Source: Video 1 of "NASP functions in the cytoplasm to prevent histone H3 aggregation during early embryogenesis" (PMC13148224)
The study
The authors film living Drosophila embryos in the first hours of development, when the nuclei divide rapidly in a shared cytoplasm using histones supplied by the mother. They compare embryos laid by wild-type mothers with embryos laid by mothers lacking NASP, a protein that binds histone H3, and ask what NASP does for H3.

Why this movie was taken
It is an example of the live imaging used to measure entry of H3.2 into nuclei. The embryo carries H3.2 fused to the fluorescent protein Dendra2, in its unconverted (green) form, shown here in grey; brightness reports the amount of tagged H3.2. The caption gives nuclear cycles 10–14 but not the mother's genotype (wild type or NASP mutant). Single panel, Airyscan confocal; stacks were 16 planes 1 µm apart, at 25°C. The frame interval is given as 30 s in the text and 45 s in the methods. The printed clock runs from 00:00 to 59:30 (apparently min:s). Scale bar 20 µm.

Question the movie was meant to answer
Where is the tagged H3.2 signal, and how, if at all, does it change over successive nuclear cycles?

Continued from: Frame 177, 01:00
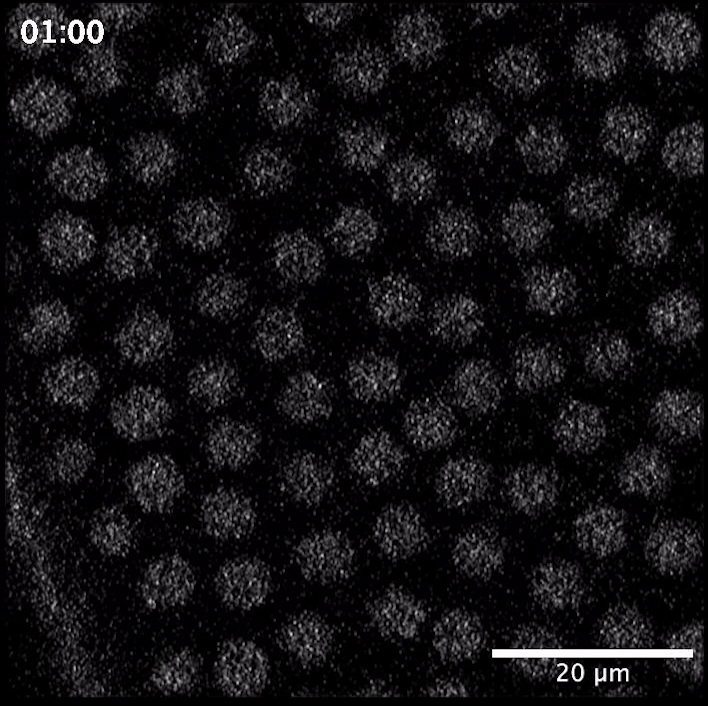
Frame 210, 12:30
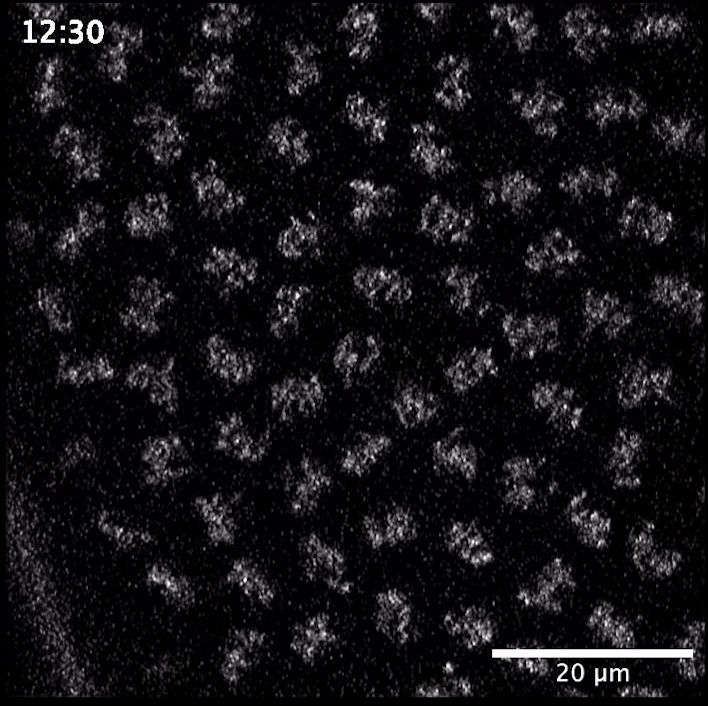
The nuclei have completed a longer interphase and entered another mitosis, with chromosomes condensed about 18 minutes after the last set, which supports cycle 13. Most uptake of tagged H3.2 came early: by 63:00 the nuclei swelled from nearly 5 to about 5.7 µm with brightness down only a tenth. They then grew slowly to about 6.2 µm by 67:00 and stalled, while their fill dimmed by about a fifth through 70:30. Net import therefore probably fell to near balance as the pool, now shared among more nuclei, ran down; bleaching or a depth shift could also dim them. In other fly embryos nuclear H3 likewise plateaus about 5 minutes into cycle 13, with negligible export (PMC12678481). They stop well short of the 7.4 µm of cycle 12 despite the extra time, which strengthens the shared-supply idea.

Between 70:30 and 72:30 the chromosomes condensed almost everywhere at once, and H3.2 marks broad, ragged bars, Y-shapes and ring-like groups, probably mostly in prometaphase, with spindles at varied tilts. They are brighter than the late nuclei, most simply because chromatin is packed. No sisters have separated.

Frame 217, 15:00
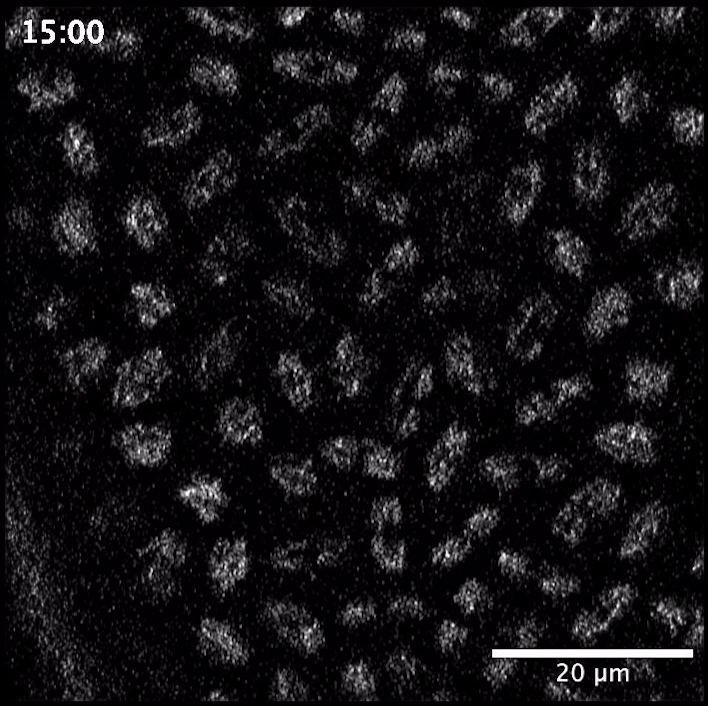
The chromosomes finish aligning and enter anaphase, probably ending cycle 13. At 72:30 the H3.2-marked groups were still broad and ragged. By 74:00 they narrow to roughly 3 µm bars and Y-shapes and look brighter, as expected from tighter packing without new histone. They hold until 74:30, probably until the last kinetochores attach.

Within the next 30 s many groups stretch into ovals or bars up to about 9 µm long. Some have already resolved into sisters 4–5 µm apart; others are hollow ovals, as expected if chromosome arms still flank the gap. Several groups near the rim remain compact. They may lag, or their spindles may be tilted, since similar ones last cycle soon split.

Tagged H3.2 stays with the chromosomes. Central groups dim most, as in earlier divisions, which again favours depth and spreading over histone loss. Completed segregation and refilling in cycle 14 cannot yet be judged.

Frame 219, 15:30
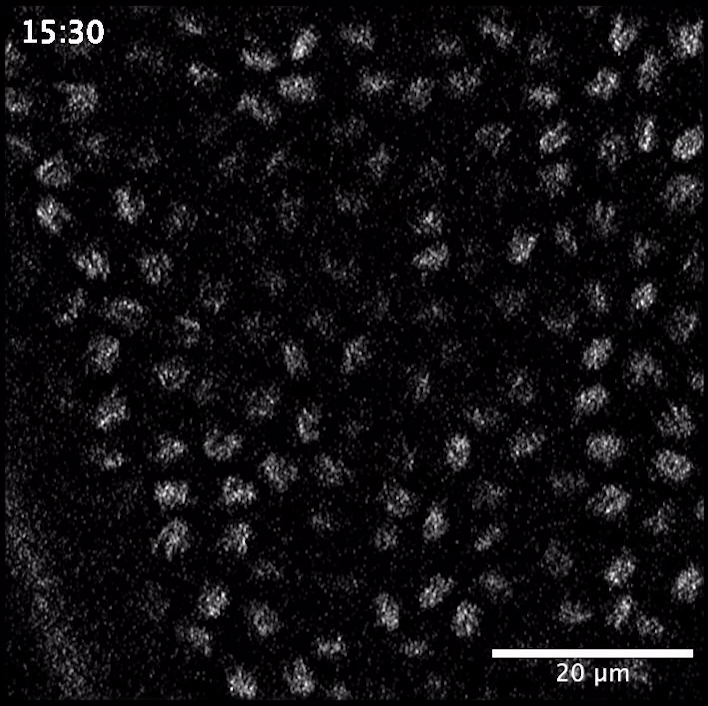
The nuclei have completed chromosome segregation in their fourth visible division and passed tagged H3.2 to their daughters, probably ending cycle 13 and opening cycle 14. Within 30 s, the ovals and bars have given way almost everywhere to compact bodies about 3–4 µm across. Roughly 75 groups have become about 110–130 bodies, including faint ones, which approaches a doubling. The compact groups near the rim have split too, so any lag was brief.

Apparent sisters lie only about 4–6 µm apart, closer than the 6–8 µm of the last division. This fits spindles shortening as nuclei crowd, but unrelated neighbours are now nearly as close, so pairing is uncertain.

Many central daughters almost fade out while those around them stay bright, the same depth-like pattern as before, probably with some loosening of chromatin. No swelling shows yet, so the daughters hold mainly inherited H3.2, and whether the depleted pool can refill them is still open.

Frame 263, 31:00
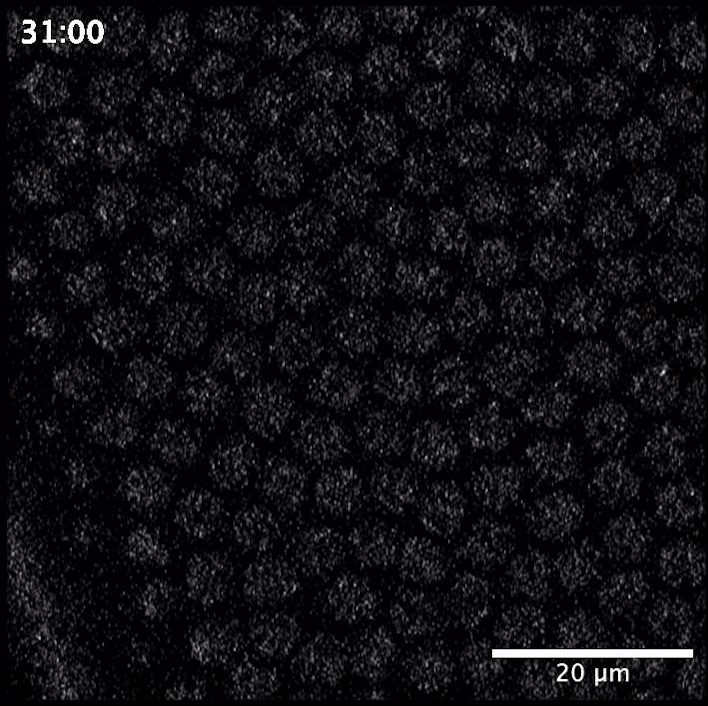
The nuclei have settled into a much longer interphase, which strongly supports cycle 14: more than 15 minutes after separation, none has condensed its chromosomes. In other fly embryos, Cdk1 activity falls here, S phase lengthens and cells form, but H3.2 shows no membranes.

Tagged H3.2 enters early, then levels off or declines. Near the rim, daughters swell from 3–4 µm to about 4–5 µm by 18:00. Most others almost vanish then, but they return from 19:00 and fill the field as roughly 4 µm nuclei by 21:00, favouring a depth shift over real H3.2 loss. They reach about 4.5 µm by 24:00; width changes little afterwards while the fill dims by about a quarter through 31:00.

More nuclei sharing a dwindling maternal pool could explain the weak signal and the drop from cycle 13's 6.2 µm. Replacement by untagged H3.2 or H3.3 and bleaching are alternatives. Cycle 14 nuclei also typically elongate inward, so these cross-sections can no longer give volume or total H3.2.

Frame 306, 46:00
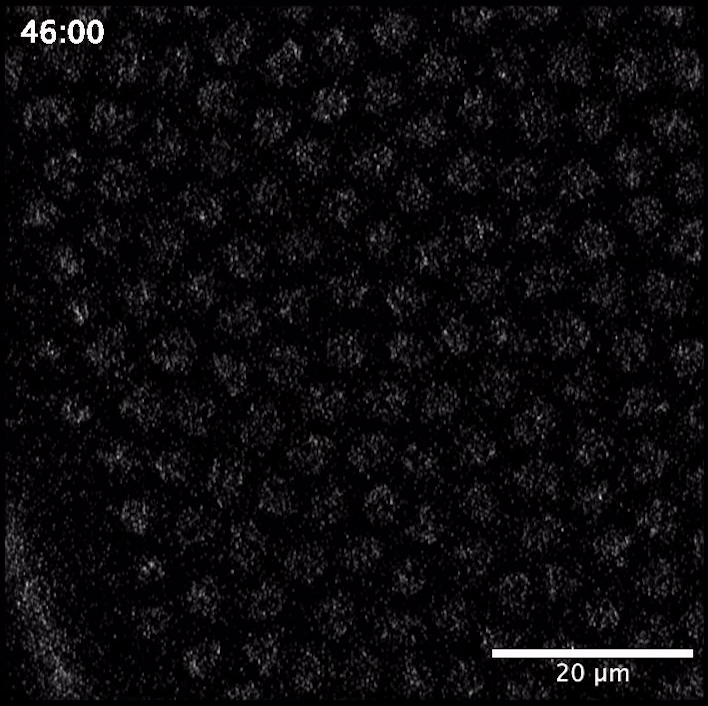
The nuclei remain in the long interphase of cycle 14. Thirty minutes after separation, none has condensed its chromosomes or divided, already well beyond the roughly 18 minutes between the previous two mitoses. Tagged H3.2 stays nuclear, with no sign of renewed accumulation.

The main change is gradual: most nuclei narrow from about 4.6 to below 4 µm, partly before and more after 38:30, leaving wider dark gaps between them while their centres stay about 5 µm apart. In other fly embryos, microtubules help stretch nuclei inward as cells form, so narrowing probably reflects that elongation, although a section nearer the nuclear tips would look similar. Cell membranes remain unlabelled here.

H3.2 does not brighten as the profiles shrink; it weakens slightly and looks patchier. Exhausted supply, replacement by untagged histone and bleaching all remain possible. A few brighter spots could be compacting heterochromatin, but with so few photons they barely exceed noise.

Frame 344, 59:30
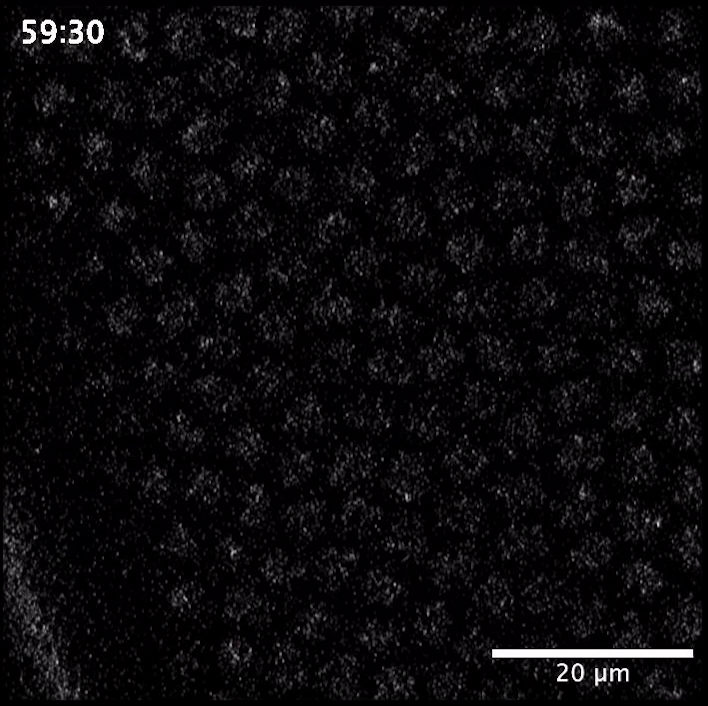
The nuclei stay in cycle 14 interphase to the end of the movie. About 44 minutes after the last separation, none has condensed or divided, consistent with the long pause in which other fly embryos form cells. Most nuclei remain about 3.5–4 µm across, so the earlier narrowing has slowed or stopped, though elongation in depth would not show here.

Tagged H3.2 remains nuclear but does not recover; it holds or drifts slightly dimmer, close to the noise. Persistence fits H3.2 retained in chromatin with little net import, while untagged replacement, bleaching and depth remain possible contributors.

The outermost nuclei lie roughly 3–4 µm farther from the band at the embryo's edge, leaving a wider nucleus-poor zone. They may be sinking inward or shifting sideways, or the section may have moved slightly. The band itself has not faded with the nuclei, so it is more likely eggshell than a store of H3.2.

From cycle 11 on, H3.2 enters nuclei, travels on mitotic chromosomes and refills the daughters less each time. That suggests a shared, dwindling pool, but without the genotype or a comparison embryo this movie cannot reveal NASP's role.

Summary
In the syncytial embryo, nuclei share one cytoplasm and probably draw tagged H3.2 from a common maternal pool. No nuclei are visible at 00:00; a lone body seen from 21:00 probably divides near 25:00, and cortical nuclei fill in from 25:30. Four near-synchronous divisions follow, with daughters separated by about 33:30, 44:30, 57:00 and 75:30 (printed 15:30, after the clock wraps), probably ending cycles 10–13. Successive mitoses are about 10, 12 and 18 minutes apart on the printed 30 s clock, as expected for cycles 11, 12 and 13. At each mitosis H3.2 marks the compact chromosomes and passes to both daughters, which lie small for a minute or two. They then swell faster than they dim, so import through rebuilt envelopes has probably added H3.2, some presumably deposited during S phase.

Nuclei reach about 8.2 µm in cycle 11, 7.4 in cycle 12, 6.2 in cycle 13, where growth stalls, and 4.5 in cycle 14, then narrow and fade without dividing for 44 minutes. A supply shared among more nuclei would explain this, but depth, bleaching and untagged replacement remain possible.

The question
The movie answers this largely. H3.2 fills interphase nuclei and stays on chromosomes through division (44:30, 56:30, 75:00). A weak cytoplasmic signal falls during interphase and rises at mitotic entry. The steady band at the embryo's edge, matched by the diffuse early glow, is probably eggshell rather than H3.2.

Late-interphase brightness is similar in cycles 10 and 11, then drops by about a quarter in cycle 12 and again in cycle 13, some 40% overall; cycle 14 is fainter still. Tagged H3 in other fly embryos falls by a similar amount over cycles 10–13, with negligible bleaching and export under those conditions (PMC12678481). Depth shifts and near-noise signal still prevent reliable totals here. The unknown genotype and absent comparison mean the movie cannot show what NASP does.

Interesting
1. If nuclei are treated as spheres, H3.2 per nucleus falls roughly twofold at each cycle from 11 to 13 while their number doubles, so the combined nuclear stock hardly grows. A finite pool may limit both content and size. Moderately sure of the trend, less of the cause. Measure full stacks, alter H3.2 dose, and follow a neutral import reporter.

2. Cytoplasm well away from nuclei brightens by about a third to a half within a minute of mitotic entry (41:00, 53:30) and fades as daughters refill. Free H3.2 is probably released when envelopes open and then re-imported. Fairly sure of the change, though it is close to the display floor. Photoconvert nuclear H3.2 before mitosis and follow it.

3. Nuclei spread after division mainly along one axis, parallel to the embryo's edge, and return over minutes (44:30–49:30, 57:00–61:00). Spindles, microtubules or cortical flow may drive it. Fairly sure of the movement; mechanism is a guess. Track nuclei alongside labelled microtubules and actin, then perturb each.

